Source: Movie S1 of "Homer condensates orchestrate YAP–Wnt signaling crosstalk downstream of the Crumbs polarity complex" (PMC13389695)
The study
The authors examine how Homer1, 2 and 3, their binding partners PATJ and FRYL, and the YAP and Wnt signalling pathways are connected, and how Homer proteins are distributed inside living cells.

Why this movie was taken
It follows GFP-Homer1 in a live cell exposed to hyperosmotic stress. The cells are most likely human HEK293T cells stably expressing GFP-Homer1 at about four times the endogenous level, with 0.4 M sorbitol added to the culture medium. There is one greyscale panel; brighter means more GFP-Homer1. No other marker is shown. The paper describes spinning disk microscopy at 37 °C for live imaging. The movie has 15 frames. A printed clock runs from 00:00 to 01:10, about 00:05 per frame if evenly spaced; its units are not stated (min:s or h:min). It is not stated whether the first frame is before or just after sorbitol addition. Scale bar 2 µm.

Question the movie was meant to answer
Does the distribution of GFP-Homer1 in the cell change under hyperosmotic stress, and if so, how, when and where?

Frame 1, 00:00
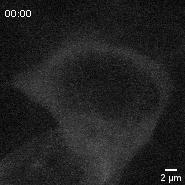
Homer1 is a cytoplasmic scaffold protein. From other work, its EVH1 domain grips proline-rich motifs in partner proteins, and the coiled-coil tail of its long forms assembles into tetramers, so one Homer complex can crosslink several partners. Such multivalent binding can build dense assemblies, as Homer does with Shank in reconstituted postsynaptic material. Sorbitol at 0.4 M draws water out of a cell within seconds to minutes, shrinking it and concentrating and crowding its proteins. The experiment asks whether that pushes Homer1 out of its resting distribution, for instance into condensates or onto a membrane or the cytoskeleton.

For now GFP-Homer1 is dispersed through the cytoplasm. It fills the thin rim around a large, dim oval, almost certainly the nucleus, and the thicker cytoplasm on one side and in the tapering extensions, where a greater depth of cytoplasm probably accounts for the stronger signal. The nucleus largely excludes it, as expected if tagged tetramers are too big to diffuse freely through nuclear pores. The close-up resolves no distinct puncta and the cell edge shows no sharp cortical line, although the dim, noisy signal could hide small clusters. The cell looks spread rather than shrunken, so it is either unstressed or has barely begun to respond.

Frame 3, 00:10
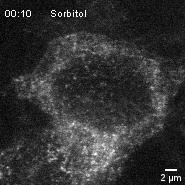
GFP-Homer1 has gone from dispersed to clustered within one frame of sorbitol being marked. At 00:05 it was still smooth, so both earlier frames are probably the unstressed baseline; by 00:10 it forms many fine puncta throughout the cytoplasm, densest in the thick region beside the nucleus, and in the neighbouring cell too.

The in-plane GFP-Homer1 signal also jumps, to about twice baseline overall and about 2.5 times in the thick cytoplasm. This is too quick for new synthesis. Sorbitol at 0.4 M more than doubles the medium's osmolarity, so water loss concentrating Homer1 roughly twofold fits, probably pushing its tetramers and their multivalent partners past an assembly threshold. In other mammalian cells, many self-associating proteins condense within about 10 s of osmotic shrinkage (PMC7948973). The cell's outline has narrowed little, so any volume loss may be mostly in height. Concentration alone would brighten the cytoplasm evenly, whereas the grain implies local assembly, although a sharper focus may contribute. Condensates fit, but binding to vesicles or cytoskeleton could look similar. The nucleus still largely excludes Homer1; its few faint specks may lie in cytoplasm above or below it.

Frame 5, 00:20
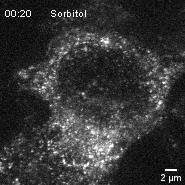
GFP-Homer1 assembly is still progressing: the fine grain of 00:10 has matured through 00:15 into brighter, more discrete puncta, and the number of bright puncta has roughly doubled since 00:10. The cytoplasm between them has not yet dimmed; around the nuclear rim and in the thick region it stays about as bright as at 00:10. Puncta are therefore gaining Homer1 without visibly draining their surroundings, either because the dispersed pool is still large or because unresolved clusters make up part of the haze. The frames are too far apart to follow individual puncta. This continued change in both cells makes a one-off focus shift less likely as the main cause, and suggests that assembly outlasts the initial, rapid water loss.

One bright cluster in the rim appears by 00:15 and is still there at 00:20, so some assemblies may be long-lived or anchored. Others line up in a curved row at the edge of the thick cytoplasm, perhaps along membrane or cortex, so not all need be free-floating condensates. The side extension has drawn in slightly and the dark nuclear area looks smaller, consistent with shrinkage, although cytoplasm overlapping the nucleus could also explain the latter.

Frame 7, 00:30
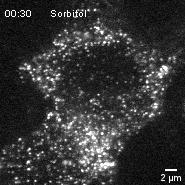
GFP-Homer1 is moving further from the dispersed pool into discrete assemblies. Through 00:25 to 00:30 the fine grain resolves into brighter, rounder puncta, and the cytoplasm between them now begins to darken, most clearly around the nuclear rim and in the neighbouring cell. Bright puncta again about double in number from 00:20 while total puncta do not fall and their apparent diameter stays near 0.4 µm. That fits continued nucleation and recruitment better than merging of small puncta into fewer large ones. The thick cytoplasm keeps a haze between its puncta, either remaining soluble Homer1 or puncta above and below the focal plane.

Round shapes fit condensates, but at roughly half a micrometre or less the puncta are close to the optical limit, so growth could be hidden and vesicle-bound Homer1 could look the same. The rim cluster and curved row from 00:20 no longer stand out in place, which weakens my suggestion that they were anchored. A larger clump now sits at the base of the side extension, which has drawn in further. The cell edge is becoming more angular, and the flank beside the thick cytoplasm has drawn in by 2 µm or more since 00:10, consistent with shrinkage between adhesion points. The nucleus still largely excludes Homer1.

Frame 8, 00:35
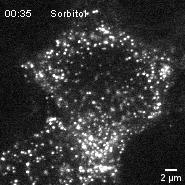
GFP-Homer1 keeps moving from haze into discrete puncta. Total puncta are starting to fall while bright ones still increase, so small clusters are now feeding or becoming larger assemblies. Loss of haze is clearest around the nuclear rim on the side away from the neighbour's free edge and at the contact between the two cells. The neighbouring cell also shows fewer small specks and more well-separated bright puncta. In the thick cytoplasm the puncta are brighter and rounder, but the haze between them has dimmed only slightly. There, soluble Homer1 or puncta out of the focal plane may persist, and a small focus shift could account for some of the sharpening.

Close pairs of puncta would fit fusion, but could equally be chance neighbours, and no merger is resolved. The clump near the side extension and the bar-like one in the thick cytoplasm both persist. The bar's failure to round up suggests several packed puncta, or Homer1 held along a membrane or filament, rather than one liquid drop. More puncta now overlie the lower nuclear area, probably in overlapping cytoplasm. The cell outline changes little, so the redistribution is outpacing any further visible shrinkage.

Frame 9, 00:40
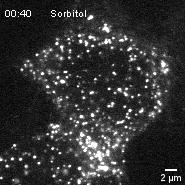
GFP-Homer1 assemblies are coarsening into fewer, larger bodies, and this step fits coalescence better than earlier ones. The granular clump near the side extension has condensed into a few bright blobs, and a string of puncta at the opposite edge from the thick cytoplasm is now one compact mass. Within the thick cytoplasm, many small puncta have given way to large irregular clusters with darker surroundings. No single merger is caught, and exchange of Homer1 between small and large assemblies could contribute.

The bar has become shorter and thicker, which weakens my suggestion that it is held along a filament. Still, doublets, short rods and lobed clumps remain, so Homer1 assemblies may touch and fuse slowly, like viscous or gel-like material, or crowd together without fusing.

More sharp puncta now overlie the nuclear area. Cytoplasm above or below a shrinking nucleus, or a focus shift, is likelier than nuclear entry, but one plane cannot settle this.

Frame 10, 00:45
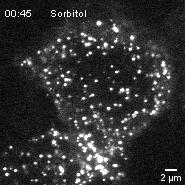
GFP-Homer1 assemblies are still coarsening: puncta are again fewer, larger and brighter. The clump near the side extension has gathered into two compact bodies with a few satellites, the small puncta at the pointed tip of the cell are fewer and grouped together, and the crowded thick cytoplasm holds larger bodies with clearer gaps. The neighbouring cell follows more weakly, with bright puncta standing out against a darker cytoplasm. Its corner is also pulling away from the main cell, deepening the notch between them by 1 µm or more, whereas the flank beside the thick cytoplasm barely moves. Faint haze persists near the cell edge, so some Homer1 probably remains soluble or in unresolved clusters.

The sparse puncta over the nuclear area can be matched tentatively between frames: several keep roughly the same arrangement while shifting slightly, suggesting confined rather than free movement. In other cells, hyperosmotic condensates are mostly confined, partly by attachment to the endoplasmic reticulum (PMC12262303). One elongated doublet there stays elongated, favouring slow or incomplete fusion. Below the nucleus, separate beads lie near where a short rod was, so some rods may be chains of puncta. Mergers, exchange of Homer1 between assemblies, and movement through the focal plane remain hard to separate.

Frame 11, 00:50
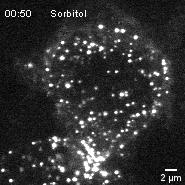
Packing now seems to be driving GFP-Homer1 clustering as much as condensation. In the thick cytoplasm, separate puncta and clumps have gathered into a lobed, branching mass, with one arm about 3 µm long, while the flanking cytoplasm has lost many puncta. The cell itself is not narrowing here: its body looks rounder, its flank has moved slightly outward, and haze extends beyond the puncta at several edges. The neighbour's corner meanwhile draws back another micrometre or so, opening the notch between the cells. Puncta at the upper and left edges moved inward while those on the right barely moved, so drift alone cannot explain it. Further shrinkage therefore does not explain the crowding well; transport, cortical contraction near the cell contact or capture by sticky neighbours are guesses. The rounder outline could reflect partial volume recovery or a different focal plane.

The mass has not rounded up, which favours sticky or slowly fusing material, or a scaffold beneath it. That revives the filament or membrane idea I played down at 00:40, though saturated signal could hide gaps. Elsewhere, the left rim clump is now one compact body, yet an elongated body near the upper edge now resolves into two, so touching need not mean fusion. Several puncta over the nucleus dimmed or vanished, probably by leaving focus.

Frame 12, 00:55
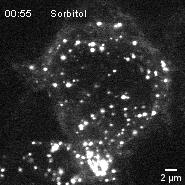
GFP-Homer1 assemblies are being rearranged into a more compact cluster in the thick cytoplasm, close to the contact with the neighbouring cell. The branching mass of 00:50 has lost its long arm and become a partly looped body, most of it farther from the nucleus, while its bright area stays about the same at 14 µm². A rigid scaffold would not be expected to lose its shape in one frame, so this weakens the filament idea again, although a flexible or contracting one remains possible. The dark gap inside suggests assemblies packed around an organelle or pocket of cytoplasm, rather than a single rounded drop.

At the neighbour's retracting corner, two compact bodies now form one elongated mass, the best candidate yet for coalescence, though contact without mixing would look the same. Fewer small puncta remain around the nucleus, through absorption, clustering or loss of focus.

Some upper-edge puncta have moved back outward while a neighbour moved inward, so the inward shift at 00:50 was not sustained; local cytoplasmic or cortical movement is probably involved. The cell's flank has moved outward again, and faint cytoplasmic haze marks an edge beyond most puncta. Homer1 is not wholly in puncta, and the cell does not appear to be shrinking further.

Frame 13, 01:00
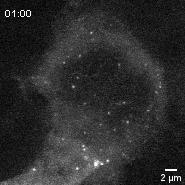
GFP-Homer1 assemblies have largely dissolved within one frame. The sorbitol label is gone, so the medium was probably returned to normal osmolarity: water would re-enter, dilute Homer1 and its partners and relieve crowding, dropping them below the assembly threshold. Nearly all the large bodies disappear in both cells while smooth cytoplasmic haze brightens around the nucleus, so Homer1 has probably returned to the soluble pool rather than being degraded. A focus shift could hide puncta, but would not readily explain the recovered haze. The broader, smoother cytoplasm fits reswelling, and the nucleus still excludes Homer1.

Coarsening took many frames, but its reversal is fast. This favours weak, reversible multivalent bonds, as in condensates, over permanent aggregates, so the sticky, gel-like material I inferred was not irreversibly set. Rapid release from membranes remains possible. A small cluster near the former dense mass, along the apparent border with the neighbouring cell, and a few faint specks persist, perhaps remnants of the largest assemblies still dissolving.

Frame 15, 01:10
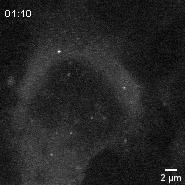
GFP-Homer1 is completing its return to a nearly smooth cytoplasmic distribution. The bright cluster left at 01:00 is gone by 01:05, although its expected place in the shifted cell is still in view, and the scattered puncta thin to a handful by 01:10. Disassembly therefore has a fast phase, when most large bodies vanished, and a slower tail, supporting my suggestion that the leftovers were still dissolving. Some puncta may have left the focal plane, and the last few could be slowly dissolving remnants or Homer1 on vesicles.

Homer1 again surrounds a dark nucleus, much as before sorbitol. With the presumed washout, this fits condensates held by weak multivalent bonds that require crowding, though dissolution alone cannot prove liquid behaviour. The rim haze is dimmer than at 01:00 but still slightly brighter than before sorbitol. It is settling toward baseline, as expected if the cell regains water and dilutes Homer1, and there is no sign of a large net loss of Homer1 to bleaching or trapped assemblies, although one plane cannot give the whole-cell amount. The cell has shifted about 4 µm, perhaps through reswelling, loosened attachment or drift. The bright neighbour shrinks to a lump at the edge of view by 01:05 and is out of view by 01:10, so recovery can be followed to the end only in the main cell.

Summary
Homer1 is a cytoplasmic scaffold. From other work, its EVH1 domain binds proline-rich partners, and the tetrameric tails of its long forms link them into networks (PMC10322149). At 00:00–00:05 GFP-Homer1 is dispersed through the cytoplasm and largely excluded from the nucleus. By 00:10, with sorbitol marked, its in-plane signal has about doubled and it has formed many fine puncta in both visible cells. This is probably because water loss concentrates and crowds Homer1 and its partners, favouring multivalent binding. Until about 00:30–00:35 bright puncta multiply and gain signal with little change in apparent size, and the cytoplasm between them starts to darken only from about 00:25–00:30, consistent with nucleation and recruitment. From 00:40 to 00:55 puncta become fewer and larger, consistent with coalescence and exchange of Homer1 between assemblies, and many pack into a looped cluster in the thick cytoplasm. Meanwhile the neighbouring cell's corner draws back from the main cell. At 01:00 the sorbitol label is gone, presumably after washout. Most assemblies have vanished and smooth cytoplasmic signal has returned. By 01:10 only a few specks remain and the soluble signal is near or slightly above baseline, so Homer1 assembly is largely reversible and appears to depend on continued osmotic stress.

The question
Yes: GFP-Homer1 redistributes under hyperosmotic stress. It changes from diffuse cytoplasmic (00:00–00:05) to punctate by 00:10, throughout the cytoplasm and most densely beside the nucleus. Puncta brighten and multiply to about 00:35, coarsen until 00:55 and largely disperse between 00:55 and 01:00. The nucleus stays mostly dark; puncta over it probably lie in overlapping cytoplasm. The movie answers whether, when and where clearly for these cells, but how only partly. Reversibility and coarsening favour condensates, yet no fusion is resolved here, and membrane or cytoskeletal binding is not excluded. In the paper's Movie S2, at closer range, bodies touch and stay two-lobed for several frames, and fewer, larger bodies follow, which fits slow fusion. The clock units, washout, single plane, overexpression and lack of a GFP-only control limit the conclusion.

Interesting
1. Homer1 puncta first appear within one frame and mostly dissolve within one, but maturing into large bodies takes about nine frame intervals, and a short tail of remnants follows dissolution. Weak bonds that need crowding could explain this: other proteins form and lose hyperosmotic foci within seconds (PMC6679407). I am confident of the contrast, less of the cause. Test with graded sorbitol steps, faster imaging and FRAP on young and old puncta.

2. Homer1 bodies often stay as doublets or lobed clumps, and the densest cluster surrounds a dark gap (00:55). This could mean slow fusion, or packing around an organelle. Confidence is moderate to low, because the bodies are near the optical limit and the signal saturates in the brightest ones. Test with super-resolution imaging, organelle and actin markers, and actin or microtubule inhibitors.

3. The cell's flank draws in by 2 µm or more by 00:30, then moves back out by about 2 µm by 00:55 while sorbitol is still marked, and faint Homer1 haze extends beyond most puncta. The cell may be partly recovering volume while its large assemblies persist. Confidence is low to moderate, because focus could contribute. Test with z-stacks, a membrane marker, volume measurement and ion-transport inhibitors.

